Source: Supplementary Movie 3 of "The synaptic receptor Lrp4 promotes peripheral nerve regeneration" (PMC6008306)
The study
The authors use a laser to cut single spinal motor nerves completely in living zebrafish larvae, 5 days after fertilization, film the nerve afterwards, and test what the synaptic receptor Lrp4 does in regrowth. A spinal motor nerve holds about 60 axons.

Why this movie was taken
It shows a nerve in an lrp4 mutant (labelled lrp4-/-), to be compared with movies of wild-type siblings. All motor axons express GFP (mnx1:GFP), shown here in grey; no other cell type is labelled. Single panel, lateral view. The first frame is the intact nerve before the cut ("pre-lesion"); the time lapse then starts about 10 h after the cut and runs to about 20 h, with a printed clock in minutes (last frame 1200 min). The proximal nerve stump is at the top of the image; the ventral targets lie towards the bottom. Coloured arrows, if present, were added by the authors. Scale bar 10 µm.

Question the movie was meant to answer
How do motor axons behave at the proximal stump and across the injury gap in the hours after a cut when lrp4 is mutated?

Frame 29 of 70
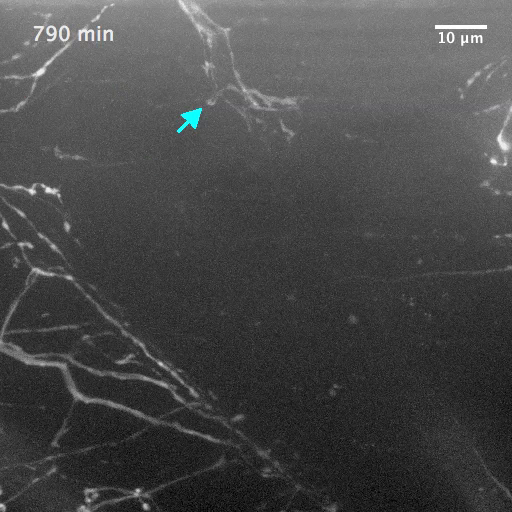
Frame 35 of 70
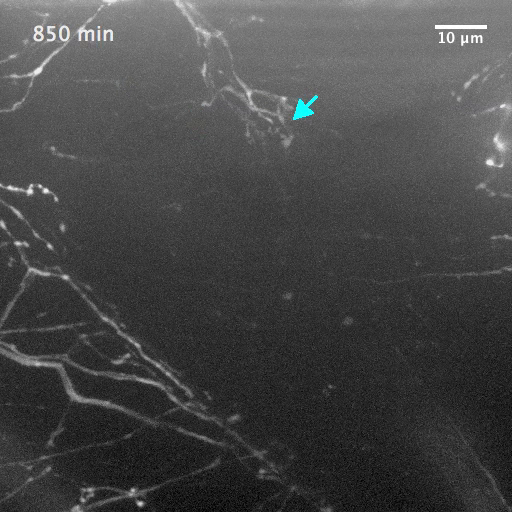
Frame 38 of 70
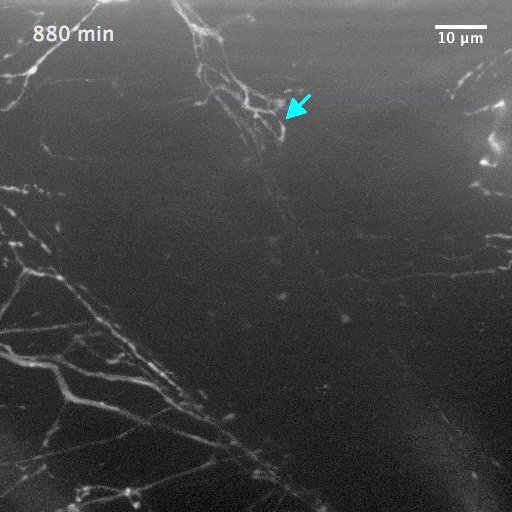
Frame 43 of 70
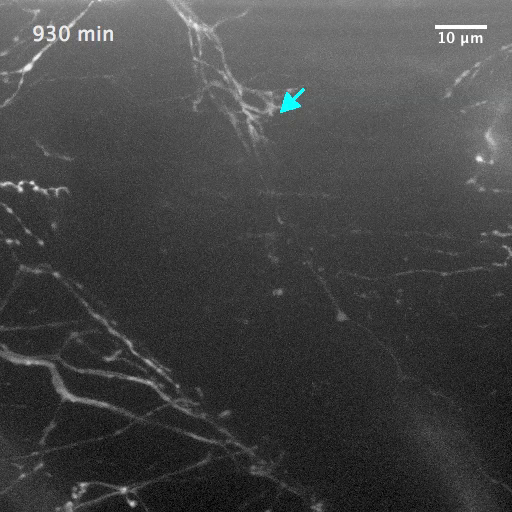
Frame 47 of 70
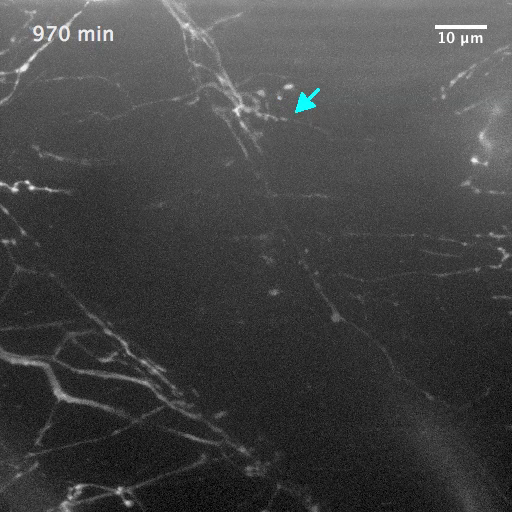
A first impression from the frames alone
The regrown pioneer's distal shaft breaks up while a more proximal stretch of axon on the same track survives. Seen: a thin straight shaft is continuous at 850-860 min, becomes a row of short pieces with a large bead by 880 min, and is nearly gone at 900 min. A short stretch nearer the cord, just beyond the round body, is visible at 860 min and again at 900 min, and is part of a continuous process by 920-930 min. Established: beading followed by fragmentation is typical of axon degeneration and of local pruning. Inference: if the two stretches belong to one axon, only its distal part was lost. That would mean a regrown axon in the mutant can cross and later lose its leading segment, so poor regrowth could come partly from failed maintenance rather than failed growth. The alternative is that two axons share the track and only one died.

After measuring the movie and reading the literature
A regrown nerve fibre loses its leading end
In one nerve of one zebrafish lacking Lrp4, the far part of a regrown motor nerve fibre broke into pieces while a stretch nearer the spinal cord on the same track remained, but whether both were one fibre is untested and a normal sibling also lost part of a regrown fibre, so the mutation cannot be blamed.

Two things cannot be settled here. All axons share one colour and the movie is a flat image, so I cannot show that the lost and surviving stretches are one axon, nor look in neighbouring planes. And there is one event in one lrp4 mutant nerve, so the role of lrp4 is untested.

What is seen is sound. A thin shaft on the old ventral path is whole at 850 min, beaded at 860-870, and in pieces at 880. Its summed signal halves from 870 to 880 min (905 to 462) while a reference fibre barely changes (994 to 915). The brightest bead shifts about 9 µm toward the cord in 40 min. A stretch nearer the cord is detectable through most of this, at the noise limit at 870 min. From 930 min a process runs on from it by another course.

Several measurements go against a simple reading. A sudden focal or projection change falls between 880 and 890 min, and debris also brightens at 860-870. The jump comes after breakup starts, but later fading and apparent new continuity with the stump cannot be taken at face value. The distal signal partly returns at 910-920 min. Most important, the pioneer's own signal on this track had earlier dropped to near background, at 710-720 min, and come back. So fading alone is weak evidence, and the shaft of 780-860 min is only probably the pioneer filmed at 580-680 min. Gaps and a displaced bead are what favour true breakup.

I put retraction with fragmentation of one axon at about 50%, and loss of one of two axons at about 30%.

The suggestion of failed maintenance in the mutant is not supported. In a wild-type sibling (Movie 1) a ventral pioneer branch also thins, sheds pieces and vanishes, from 424 bright pixels to 1, with other axons nearly steady. That is a terminal branch and this is a longer shaft, so the match is not exact. The other mutant movie has no scorable crossed axon.

The paper does not report the event: Fig. 1n (860 min) and 1o (1190 min) fall on either side of it with one pioneer arrowhead, and Figs 2 and 3 do not show it. Retraction bulbs and blebbing of regenerated zebrafish motor axons are already published (PMC10464982). What remains new is small: one example on a correct trunk path, and a caution that the late fibre in Fig. 1o may not be the uninterrupted early pioneer.

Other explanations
1. Two axons on one track, one lost (about 30%). For: near-parallel short lines at 870-880 min, a process at the right edge from 880, distal signal again at 910-920 min. Against: two full shafts are not resolved at 850-860 min. Cannot be excluded with one colour.
2. Visibility change: depth, or thinning below detection (about 12%). For: fading and return at 710-780 min, debris brightness changes at 860-870 and 880-890 min. Against: reference fibre, lower-left axons and haze steady at 860-880 min; gaps and beads appear first.
3. Moving varicosities in an intact thin axon (about 6%). For: bead at 830-840 min, whole shaft at 850. Against: a whole shaft is not seen again after 880 min.
4. Old distal remnant (about 2%). Against: the growth cone is filmed going down this path.

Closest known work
PMC10464982 (opened) is nearest: regenerated zebrafish pectoral fin motor axons that are mistargeted form a retraction bulb, bleb and retract in 9/9 filmed fins, starting at 19 +/- 2.6 hpt. Same: distal loss of a regrown motor axon. Differs: fin, misrouted axons, not lrp4 mutant, and somewhat later than the 14.5-15 h here. Left as new: only that it can be seen on the correct trunk path in one lrp4 mutant nerve.
PMC6396928 (opened at passages): siblings and dynein mutants extend and retract growth cones; no breakup of a long regrown shaft in the passages read.
PMC6008306 (source, opened): not reported.
PMC3780720, PMC12867548: search results only, not opened.

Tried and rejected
Whole-frame alignment and the first tracker failed before frame 28; replaced in a check. Focus loss tested with debris, fibre, haze and a reference fibre: weakened, not excluded. Timing the stump-to-body process as a follower failed, because its signal rises together with the focal jump. Continuity of the pioneer from 670 to 860 min was tested and is interrupted at 710-720 min. Movie 2 dots too near noise. Movie 5 green channel rechecked for a crossed axon: not scorable, Schwann signal bleeds in.

